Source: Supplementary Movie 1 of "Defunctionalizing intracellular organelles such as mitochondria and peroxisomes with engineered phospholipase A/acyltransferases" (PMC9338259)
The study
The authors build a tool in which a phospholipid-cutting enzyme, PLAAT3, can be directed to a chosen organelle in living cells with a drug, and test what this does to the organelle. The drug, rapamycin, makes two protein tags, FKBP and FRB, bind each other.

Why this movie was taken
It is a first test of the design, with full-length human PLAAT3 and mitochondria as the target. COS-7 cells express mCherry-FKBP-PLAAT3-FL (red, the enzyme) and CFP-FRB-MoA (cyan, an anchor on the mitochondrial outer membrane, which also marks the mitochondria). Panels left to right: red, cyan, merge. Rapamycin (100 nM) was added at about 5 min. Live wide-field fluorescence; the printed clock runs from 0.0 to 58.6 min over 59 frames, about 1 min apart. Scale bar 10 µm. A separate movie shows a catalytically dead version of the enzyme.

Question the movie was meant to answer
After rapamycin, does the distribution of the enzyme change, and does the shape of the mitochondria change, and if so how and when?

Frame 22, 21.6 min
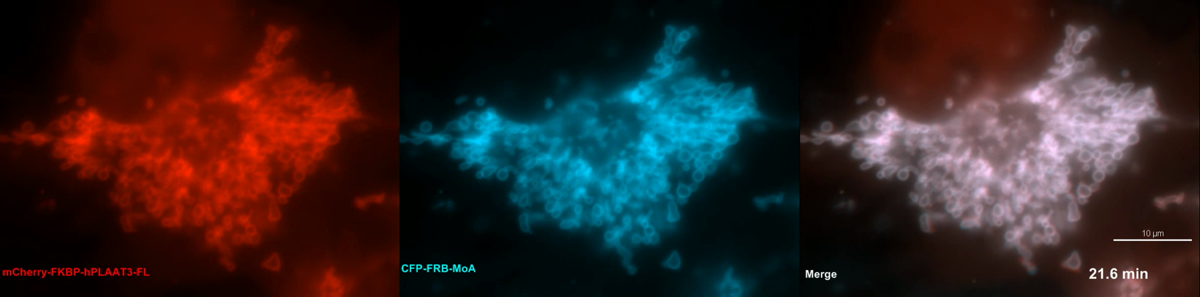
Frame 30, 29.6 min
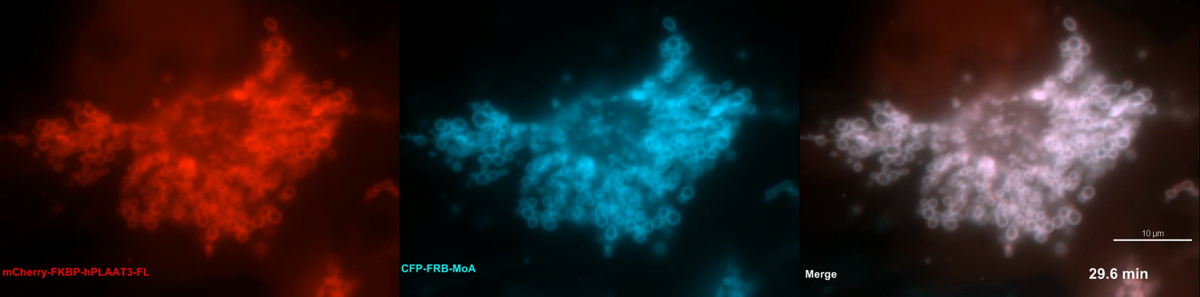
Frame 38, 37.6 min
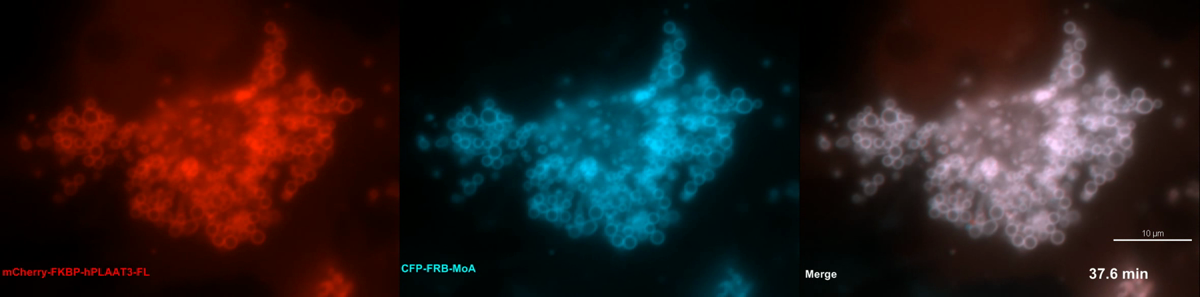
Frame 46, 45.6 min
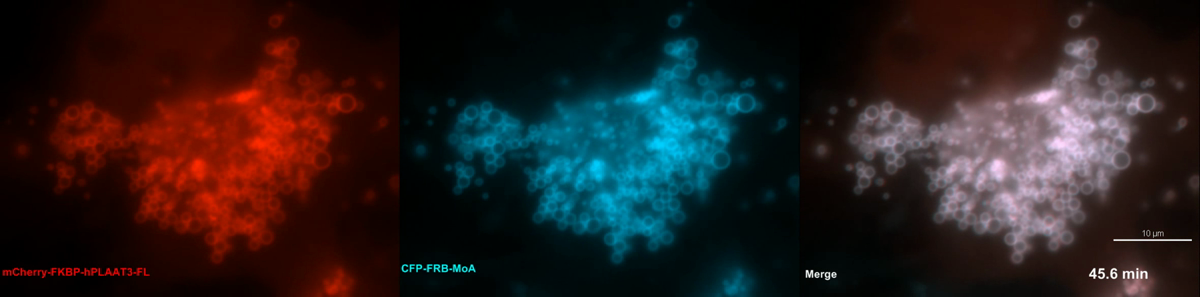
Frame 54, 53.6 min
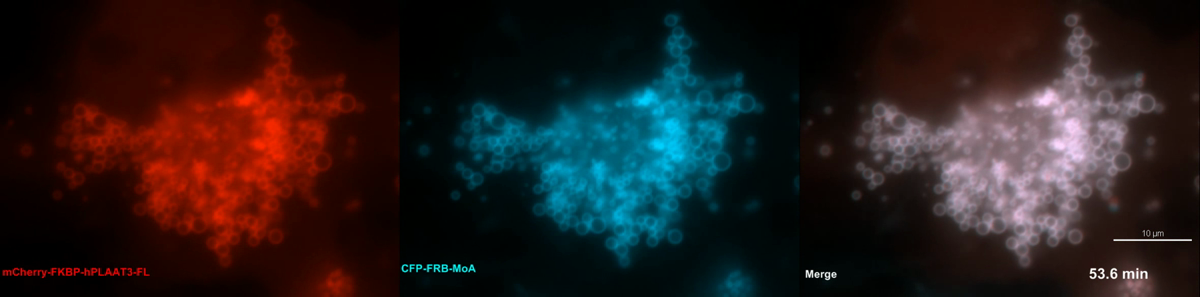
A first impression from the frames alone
Two rounded mitochondria appear to coalesce and relax into one large sphere. Seen: two touching outlines at 38.7 min, one angular outline without an evident partition at 39.6 min, and one circle by 41.6 min that persists to the end. Knowledge: outer-membrane fusion normally needs mitofusins, and lysophospholipids can inhibit or assist fusion depending on leaflet and shape. Inference: the altered outer membranes can still fuse, or tension drives coalescence. Inner membranes may remain separate within the shared outer envelope.

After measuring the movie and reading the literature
Two swollen mitochondria merge into one sphere
After a lipid-cutting enzyme is brought to mitochondria, two touching mitochondrial balloons in one cell lose the border between them and round up into one larger ball; in a second movie two beads joined by a visible thin tube do much the same, so reopening of an existing neck may explain it without any new fusion.

No test of mechanism was possible: these frames have no marker exchange, no depth information and no mitofusin control. What follows separates one clear sight from its explanation.

Recruiting PLAAT3 to COS-7 mitochondria turns the network into rings, each a swollen outer-membrane envelope. In one event in one cell, two rings touch in frames 38-39, become a single pear-shaped outline in frame 40, and are a circle by frame 43 that lasts to frame 59. The shared border measures 157 grey levels in frame 38, brighter than the outer walls, falls to about 100 in frame 39 and is absent from frame 40. Red agrees. Circularity rises from 0.85 to 0.99 in about three minutes. Focus and frame-difference measures are flat. The final radius fits summed volumes better than summed surfaces, but the lower ring was changing beforehand, so I do not lean on that. The rings also overlap in projection in frames 36-37, which keeps a depth explanation alive at about 10%.

The reader inferred fusion of altered outer membranes. Movie 3, with the 18TM enzyme, offers a simpler route. Two beads on one visible thin tubule slide together, touch, form a pear and then a nearly round ring still attached to the tubule. There a link already existed, so a widening neck is enough. That link is seen in one of two clear mergers; in the main movie it is unresolved, although the pair stays in contact for about seven minutes first. The Movie 3 product then shrank to a bright cap and its intensity fell throughout, so it is not a second lasting large sphere. Two touching pairs followed in sampled frames stayed distinct, though their depths are unknown. I put neck opening at about 50% and fusion of separate organelles at about 35%. Inner membranes are untested. The lipase-dead movie makes no spheres in the frames viewed, so it cannot say whether merging needs the enzyme. Movies 4 and 5 were too coarse as viewed.

The source paper draws a one-way path of blebbing, tearing, rounding and shrinkage; I found no merging in its text search, Figs 1-2 or the supplement searches. Slow fusion of large mitochondria is reported in hypoxia, and fusion of swollen ones after gambogic acid. What remains new is the setting: two mergers in two cells show that some beads coalesce as well as tear apart. Photoactivating matrix and outer-membrane markers in one bead, with z-stacks, with and without MFN1/2, would decide.

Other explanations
1. Fusion of two separate mitochondria, mitofusin-driven or lipid-assisted, about 35%. For: two complete-looking rings, no neck seen, and swollen mitochondria are reported to fuse. Against: Movie 3 shows a merger of already connected beads (1 of 1 clear). Untested: no marker exchange, no MFN data.
2. Overlap in projection, or one ring leaving focus while the other swells, about 10%. For: single-plane wide-field; rings overlap in frames 36-37; the lower ring's fitted radius rises 5.5 to 7.5 px in frames 36-39. Against: inner arcs vanish in both channels while the outer contour stays continuous and lobed, then relaxes to a circle; no second ring visibly re-emerges from it in the frames viewed. Two channels in one plane are not independent evidence on depth.
3. Display, splice or repeated frames, or swelling of one sphere hiding the other, together about 5%: measures flat; the pear in frame 40 does not fit simple swelling.
Inner membranes: untested; no inner-membrane or matrix marker in this movie.

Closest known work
Nearest: PMC10336010 (opened in passages): in 24 h hypoxia two large mitochondria contact, fuse and remodel in more than 30 s against about 12 s in normoxia, with matrix and outer-membrane markers and photoactivation. Same: contact, merger, slow rounding into a large sphere. Differs: hypoxia, no recruited phospholipase.
PMC6385239 (opened in passages): gambogic acid causes swelling, then fusion of swollen mitochondria into oval or spherical megamitochondria in time-lapse. Differs: trigger.
PMC13627768 (opened in passages): review of pearling, beads and necks on a continuous contour, often reversible. Differs: no hit for beads coalescing.
PMC4929004 (not opened, abstract): mitofusin docking ring in yeast fusion in vitro.
Left as new: only the setting, coalescence of spheres after phospholipase recruitment, against the source's one-way scheme. My title-and-abstract searches found no such report.

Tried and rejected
Other candidates in the main movie: top pair, frames 32-35, more likely a ring losing focus; right-edge sphere near (720,160) grows without a clear partner; left and bottom clusters unresolved. Surface-conserving merger fits less well than volume-conserving, but the budget depends on the frame used. Intensity conservation in Movie 3 failed (94,312, 84,021, 74,191 over frames 25-27), so it supports nothing. No merging rate was counted. Movie 5 has a matrix marker, but was viewed only at whole-field scale, so inner-membrane behaviour was not examined there.

